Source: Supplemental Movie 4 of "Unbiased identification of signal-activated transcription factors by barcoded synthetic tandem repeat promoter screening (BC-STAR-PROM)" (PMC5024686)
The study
The authors developed a pooled reporter screen to find transcription factors that respond to a signal, tested it with drugs acting on the actin and tubulin cytoskeleton, and used live imaging to follow the activity of one factor, serum response factor (SRF), in single proliferating cells.

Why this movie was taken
It is the higher-density counterpart of a low-density movie (400,000 instead of 100,000 cells seeded per dish). The cells are 41-3T3, a mouse NIH3T3 line with a single-copy destabilized luciferase gene driven by repeats containing SRF-binding sites (CArG boxes); no drug or siRNA is mentioned. Medium: DMEM with 20% serum and luciferin. Single panel: grey is bright field, red is luciferase bioluminescence, reporting activity of the SRF-driven promoter. Olympus LV200, 20X objective, one frame every 15 min (10 min exposures), 180 frames, about 45 h. Bright-field illumination is uneven. No clock or scale bar is given.

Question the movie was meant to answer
How does the reporter signal in individual cells behave over time in a culture seeded at this higher density?

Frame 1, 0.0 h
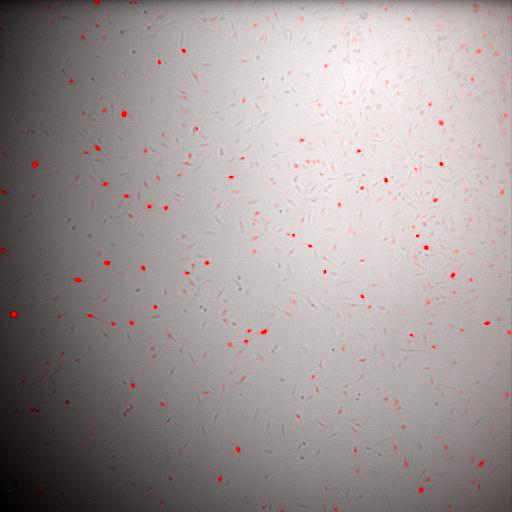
These are mouse NIH3T3 fibroblasts carrying one copy of a promoter built from CArG boxes, the DNA sites bound by SRF. From other work, SRF is switched on through two partner families: MRTFs, which monomeric actin holds inactive until Rho signalling drives actin into filaments, and TCFs such as Elk-1, which ERK phosphorylates. Serum feeds both routes, while adhesion, spreading and cell shape act mainly through actin. The luciferase is destabilized, so its light should fall within hours once transcription stops, and each cell's glow approximates its recent SRF-driven output. The movie asks whether that output is steady, drifting or pulsatile as cells divide and crowd.

At the start the fibroblasts are well short of confluence, most of them attached, spindle-shaped and separated by bare substrate. Although they share the same serum-rich medium, their reporter output differs widely: a minority glow intensely, more are faint, and many spindles show no detectable signal. With one reporter copy per cell, gene dosage is an unlikely cause. Several of the brightest signals are compact, and probably come from rounded or poorly spread cells, though glare could hide their outline. One frame cannot tell lasting differences between cells from unsynchronized pulses caught at different phases.

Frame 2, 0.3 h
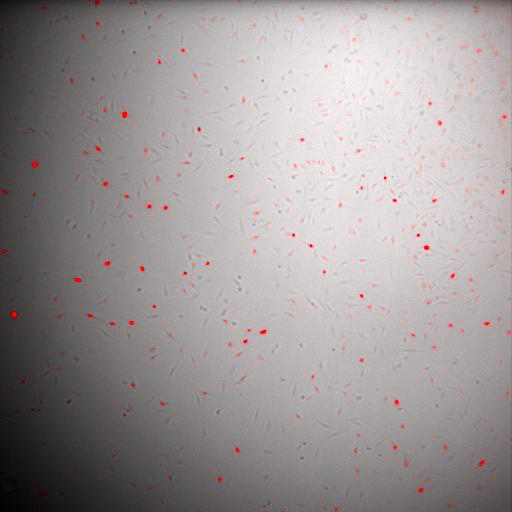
Over this first quarter hour, most fibroblasts keep most of their SRF-driven output. Nearly all the bright cells stay in place, the typical one retaining nearly 90% of its light, and many spindle-shaped neighbours remain dark. The differences between cells therefore outlast one exposure, although 15 min is too short to separate stable states from slow pulses, or to say whether the small overall loss is a trend.

A few cells change abruptly. In the crowded upper part of the culture, one strong compact signal falls to a faint trace in place, another fades sharply and spreads out, and a new one appears a short distance away. Lower down, a faint cell becomes intense, its summed light tripling. Promoter shutoff alone is unlikely to explain the collapse of the compact signal, because even destabilized luciferase should leave more light after 15 min. A loosely attached cell may have moved out of focus or resettled, or may have lost the ATP that luciferase needs. The cell that brightens without moving is a better candidate for a real rise in reporter output, because redistributing existing enzyme would not triple the total.

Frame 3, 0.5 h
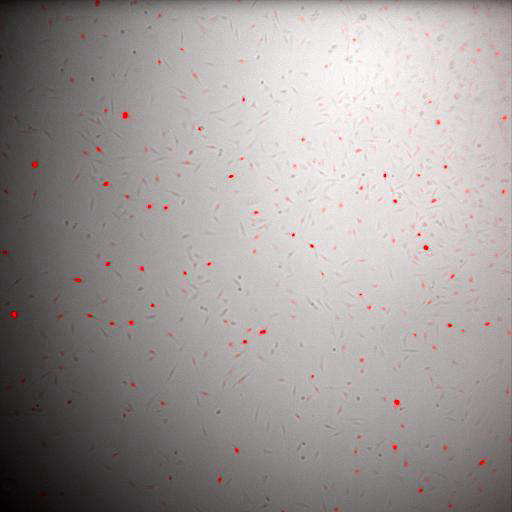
The fibroblasts' SRF-driven output is now falling in more cells than it rises in: the typical initially strong emitter has about 70% of its starting light, and the culture as a whole about 80%. Only a few cells move the other way. The cell that lit up at 0.3 h lower in the culture is brighter still, so its rise has lasted. In the upper-middle, one weakly glowing spindle becomes intense and compact without leaving its place. A second cell brightens toward the lower right. Because all share the same medium, a lack of luciferin alone would not produce these rises, so local cell state matters even if a shared decline is beginning.

Not every shift need be transcriptional. In the crowded upper region, the compact signal that had collapsed to a trace 15 min ago is bright again at almost the same place, which fits a change of shape, height or attachment better than promoter shutoff and restart. A cell that rounds up gathers its light into a smaller, brighter spot, which may sharpen the upper-middle signal, although its summed light also nearly doubles. A true SRF pulse should persist over the next frames and then decay over hours.

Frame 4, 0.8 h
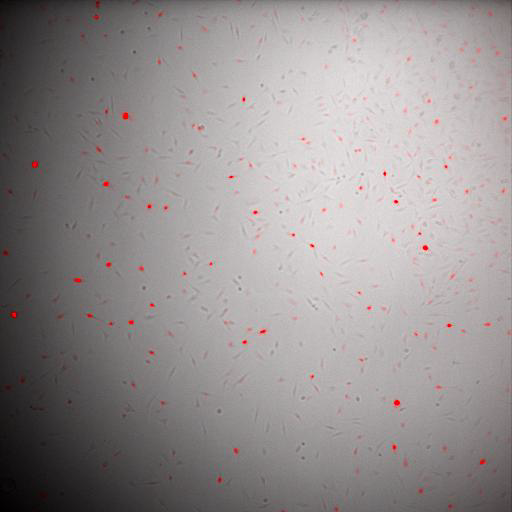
Some of the fibroblasts appear to be dividing, and luciferase made before division is being shared between the daughters. In the crowded upper right, an elongated glowing cell becomes two small, similar spots side by side. Left of centre, a rounded, strongly glowing cell gives way to two weaker adjacent signals whose summed light roughly matches that of the single one, as sharing predicts. A third candidate nearby is weaker: a compact emitter becomes an unequal pair, but a faint neighbour already lay beside it at 0.0 h. Splitting the enzyme would dim each cell without SRF activity falling, so some of the abrupt changes noted earlier may reflect rounding and division.

Division cannot explain the broader trend, however. The number of strong emitters and the total light have both fallen each exposure since 0.3 h, and the typical initially strong cell keeps only about 60% of its light. A few stay intense, such as the cell that lit up at 0.3 h, while most fade gradually in place. A culture-wide decline in reporter output is therefore emerging beneath the individual rises, as expected if a response to plating or fresh serum is ending.

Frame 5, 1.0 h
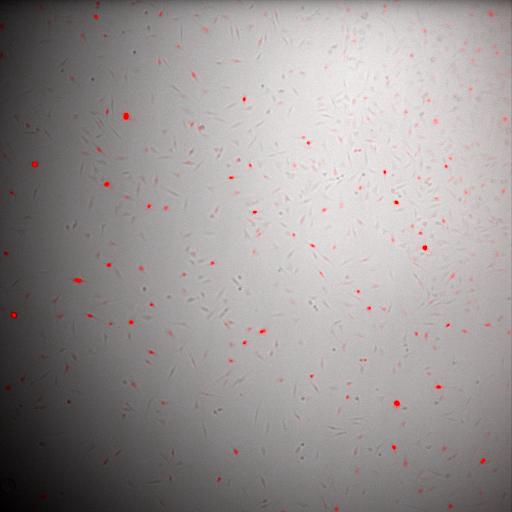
Division remains the best explanation for some of the rapid reporter changes. In the crowded upper right, the matched pair persists as two equal, faint signals, as expected of sisters sharing their mother's luciferase. Lower in the culture, right of centre, another single faint emitter has become two small spots over a pair of dark, rounded bodies, almost certainly a new division. In the unequal pair nearby, the weaker member has become compact and bright while its partner has faded; sharing inherited enzyme would not reverse the ranking, so these are neighbours changing independently.

Toward the lower right, a dim cell becomes intense and compact in place. It could be rounding for mitosis or raising SRF-driven output; splitting into two weaker signals soon would favour mitosis.

Beneath these single-cell events, the culture-wide decline continues. Total light is now about two thirds of its starting value, and more than half of the initially strong emitters have lost at least half of theirs, while a few remain as intense as before. Most cells are thus leaving the high state together but at different rates, which suits an adapting response to a shared stimulus better than independent pulses alone.

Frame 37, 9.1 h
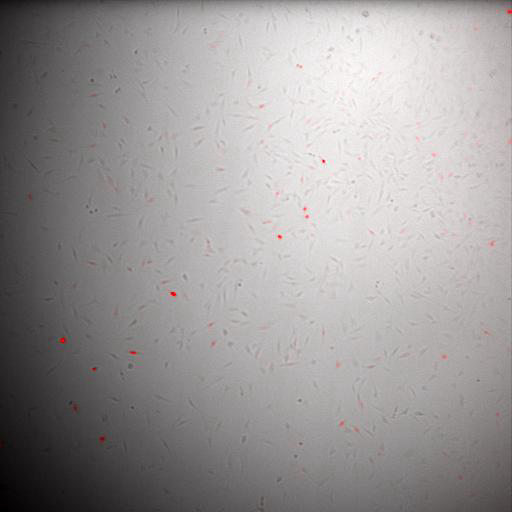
Most of the fibroblasts have lowered their SRF-driven output: strong emitters have fallen from nearly 50 at 1.0 h to about 10, while spindle-shaped cells are as numerous as before. Widespread cell loss therefore cannot explain the fall. Total light halved from its starting value by about 3 h and levelled off near 7 h, so the early high state was temporary. A response to plating, spreading or fresh serum that then adapts is the likely cause; in serum-stimulated NIH3T3 cells, MRTF target transcription falls back to basal within about 2 h (PMC4963197). Falling luciferin could contribute, but several cells still become intensely bright.

Against this lower background, the cells show separate bouts of reporter output. One cell left of centre becomes bright within 15 min and stays bright while still spindle-shaped, two near the centre rise over 15 to 30 min, and others fade gradually. This asynchrony in shared medium points to triggers within individual cells.

Division may be one. The sisters born in the crowded upper right at 0.8 h went dark within an hour, and at about 2.8 h a cell where one of them lay became bright for an hour. The second pair of sisters did not light up in the same period, so the response is not uniform. Near the top, by contrast, a spindle glows for about an hour and then splits into two faint spots, so that bout came before division. Near the centre, two separate cells brighten one after the other; the lower had a bout at 6 to 7 h and faded before rising again, so output can recur in one cell.

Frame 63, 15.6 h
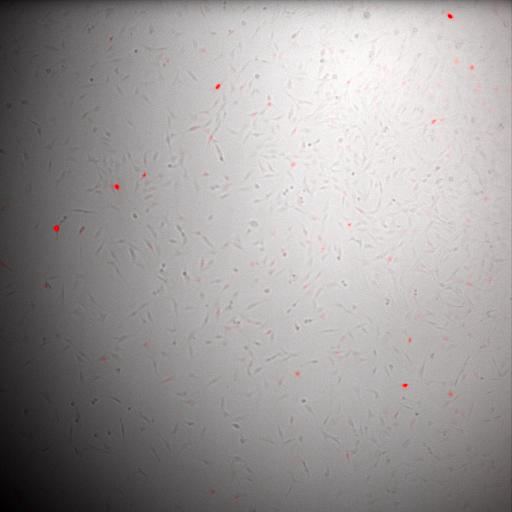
The culture keeps a small, changing set of strongly SRF-reporting fibroblasts while most cells stay weak or dark. The bright group toward the lower left at 9.1 h has gone, and strong emitters now lie elsewhere among still-abundant spindles. The continued low background also supports the view that the early high state was temporary.

The intense cell left of centre shows how one bout begins. At its site a dark rounded cell divides at about 11 h, the daughters flatten into spindles without detectable light, and about two hours later one of them probably lights up, becoming intense by 14 h and staying so. Its reporter therefore rose after respreading, which cannot be light gathered by mitotic rounding. MRTF released as the new cell rebuilds its actin is a possible cause, but one lineage does not establish the link.

Within the last hour, cells at the upper right, far left and upper left of centre also brighten in steps over roughly 30 to 45 min. In the crowded region, one emitter appears within 15 min and then fades more slowly, as expected if enzyme decays after a brief burst. A compact bright neighbour dims as its signal elongates, so respreading may contribute there. Likewise, the upper-left riser becomes more compact, making mitotic rounding an alternative to new SRF-driven transcription.

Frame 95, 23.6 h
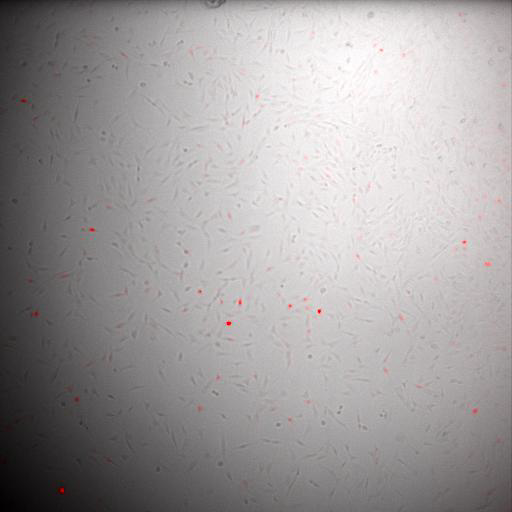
The fibroblasts have multiplied into a denser layer, roughly a third more cells than at the start, with spindles filling gaps and lining up in streams in the crowded upper right. SRF-driven output remains a matter of scattered bouts: the strong emitters of 15.6 h have been replaced by others elsewhere, and most cells stay weak or dark. Detectable signals have nevertheless doubled since about 20 h, so output is not simply running down.

Within the last hour, one central cell rises from undetectable to intense over about 30 min and stays bright, while its already bright neighbour falls to moderate. Such opposite behaviour side by side favours cell-intrinsic triggers over a shared soluble cue. Another cell just right of centre and one at the right edge of the crowded zone also rise over about 30 min, although rounding before mitosis could contribute. Two emitters within that zone fade stepwise over the hour, as expected if synthesis stops and unstable luciferase decays. Renewed bursts after almost a day argue against general luciferin exhaustion.

A compact upper-right emitter, intense at about 21 h, fades over some 1.5 h and then drops out between one exposure and the next. Most of that loss fits decay after the promoter shuts off, with a change of shape or detachment possibly completing it.

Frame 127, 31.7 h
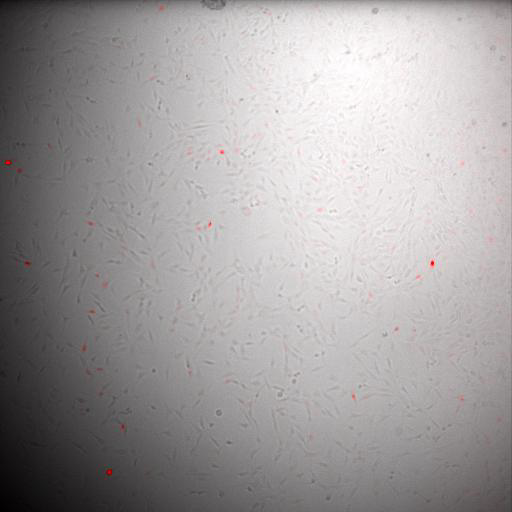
The fibroblasts still use the SRF-driven promoter in separate bouts. The central cluster active at 23.6 h has gone dark although spindles still occupy that area, and strong emitters are now scattered, many on the left. The layer is denser, and its most crowded part now holds only a few faint signals. Bright-field glare there is as strong as at the start, when dozens of signals showed through it, so output has probably fallen in those cells. Crowding does not block strong output everywhere, though. At the right edge of that zone, one cell goes from undetectable to faint, bright and then intense over about 45 min. It is still elongated as it climbs, which suggests accumulating luciferase more than rounding before mitosis.

Other cells left of centre and lower right also rise, while two on the left fade gradually over the hour, as expected if synthesis stops and unstable enzyme decays. One lower-left cell stays intense throughout. At the far left, a dimmer spot joins a bright one; they may be sisters, but their unequal signals fit two neighbours as well.

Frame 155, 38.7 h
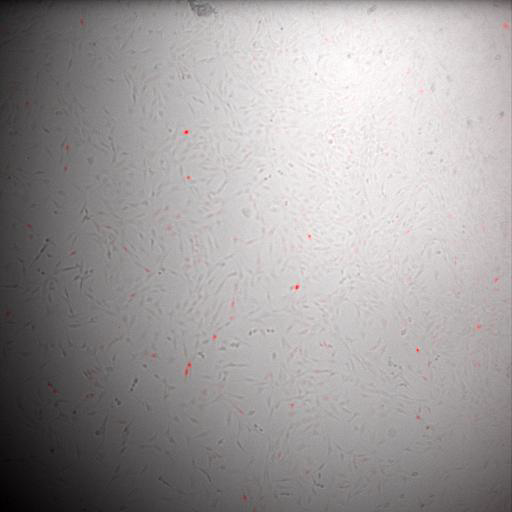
The fibroblasts continue to switch the SRF-driven promoter on in brief, unsynchronized bouts after almost 39 h, but new strong bouts are becoming rarer although cells keep increasing: about 17 begin between 36 and 40 h, against about 30 in a similar span a day in. The strong emitters of 31.7 h, including the one beside the crowded zone, have been replaced by others elsewhere, mainly around the centre and lower half. The layer is denser still, and its most crowded part is almost silent. Glare there has not changed, so lower output in crowded cells is the better explanation.

Within the last hour, a cell at the lower edge of that zone climbs from undetectable to bright over about 30 to 45 min, and another below the intense upper-left emitter also switches on. That emitter itself dims gradually, consistent with decay of unstable luciferase. A lower-right cell rises over 30 min and then weakens by 38.7 h, so rounding and respreading may contribute to so short a pulse. In the lower-left pair, the stronger member fades until the two nearly match, which simple sharing between sisters would not explain. The central emitter stays strong, arguing against general luciferin exhaustion.

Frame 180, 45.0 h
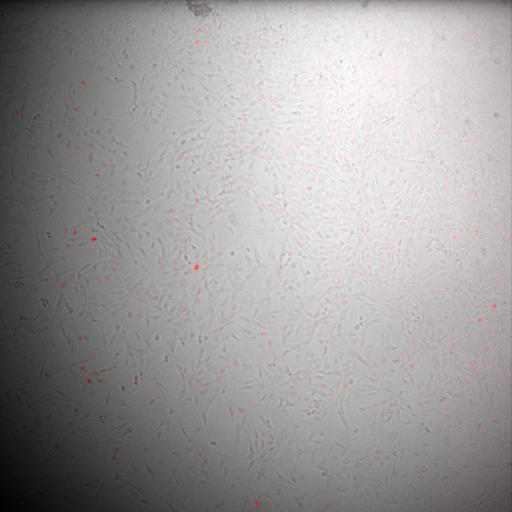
The fibroblasts have nearly stopped firing the SRF-driven promoter as the layer closes. Cell number is about double that at the start, yet between about 44.2 and 44.8 h almost no cell reaches high output and total light is the lowest of the movie, a third of that at 38.7 h. The most crowded part holds at most a trace of signal, where dozens of emitters showed at the start under the same bright-field glare. Crowding is a strong candidate for the cause, through confined spreading or cell contacts that leave MRTF inactive, but consumed serum factors or falling luciferin could also lower output.

The machinery can still respond strongly. In the final exposures one cell left of centre goes from undetectable to intense in about 30 min, and another farther left climbs over about 45 min, as accumulating luciferase would, though mitotic rounding could add to either rise. Meanwhile, the upper-left and lower-left emitters dim stepwise, consistent with decay of unstable enzyme. Neighbours in shared medium thus remain unsynchronized: after the early decline, output looks pulsatile in single cells, and pulses become scarce as the culture fills, with triggers that this movie cannot identify.

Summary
These fibroblasts turn cytoskeletal and serum signals into SRF-driven transcription. From other work, Rho-driven actin assembly frees MRTF to activate SRF, while ERK acts through TCFs. Unstable luciferase reports recent output, so light fades when synthesis stops.

At the start many sparse, attached cells glowed strongly while neighbours in the same medium stayed dark. The decline began at once: total light fell by a third in the first hour, halved by about 3 h and levelled off near 7 h, although cell number did not drop. Some signals split in two, as expected of division. From 9.1 to about 32 h high output came as scattered bouts in changing cells. A bout typically rose in 15 min to 1 h, faded over about an hour and lasted about 2 h in all, with some lasting 4 to 5 h. The cells roughly doubled in number by 45 h, yet new strong bouts fell from about 30 per 4 h to about 10. At 44.2 to 44.8 h almost no cell was bright, before two lit up at the end.

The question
In this dish, individual fibroblasts activate the SRF reporter in transient, unsynchronized bouts after an early shared wave, and the bouts become rare as the layer fills. Relative to cell number they fell roughly fivefold from about 14 to 42 h. The authors' legend says induction ceases at confluency; the frames show a near stop rather than a complete one. The early wave is not a density effect, because the low-density movie shows the same fall, somewhat later. Elapsed time alone is unlikely to end the bouts, because low-density dishes still fired after 60 h. Serum and luciferin consumed by more cells remain possible causes. Display scaling prevents comparing per-cell rates between dishes, and lineages were not followed systematically.

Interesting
1. The early wave may be a response to fresh serum and plating that then adapts. After serum stimulation of NIH3T3 cells, MRTF target transcription returns to basal within about 2 h (PMC4963197). In the companion movies, the wave is much weaker with MRTF siRNA than with control siRNA at similar cell numbers, which suggests that it needs MRTF. These are single dishes and display scaling may differ. Changing medium on settled cells, with a constitutive luciferase, would separate serum from plating and luciferin loss.

2. Some bouts may follow division. At one site a cell divided at about 11 h, its daughters flattened, and a bout of about 5 h began two hours later. Other bouts came just before division, and one pair of sisters stayed dark for hours. Rounded cells were not clearly more common near later bouts than expected by chance, so confidence in a general link is low; migration weakens that test. Several bouts began in spindle-shaped cells, so rounding cannot explain them all. Tracking every lineage with a cell-cycle reporter and an MRTF inhibitor would test this.

3. The most crowded region falls silent more completely than the rest. From 20 to 28 h to after 36 h, its detectable signals drop about fourfold to fivefold, against less than twofold elsewhere. Its glare does not change, and early signals showed through it, so hidden light is not the main reason. Confined spreading raises G-actin, which should lower MRTF activity (unpublished result cited in PMC12813672). Confidence that local density matters is moderate. Measuring bioluminescence alone on micropatterns of fixed area would test it.

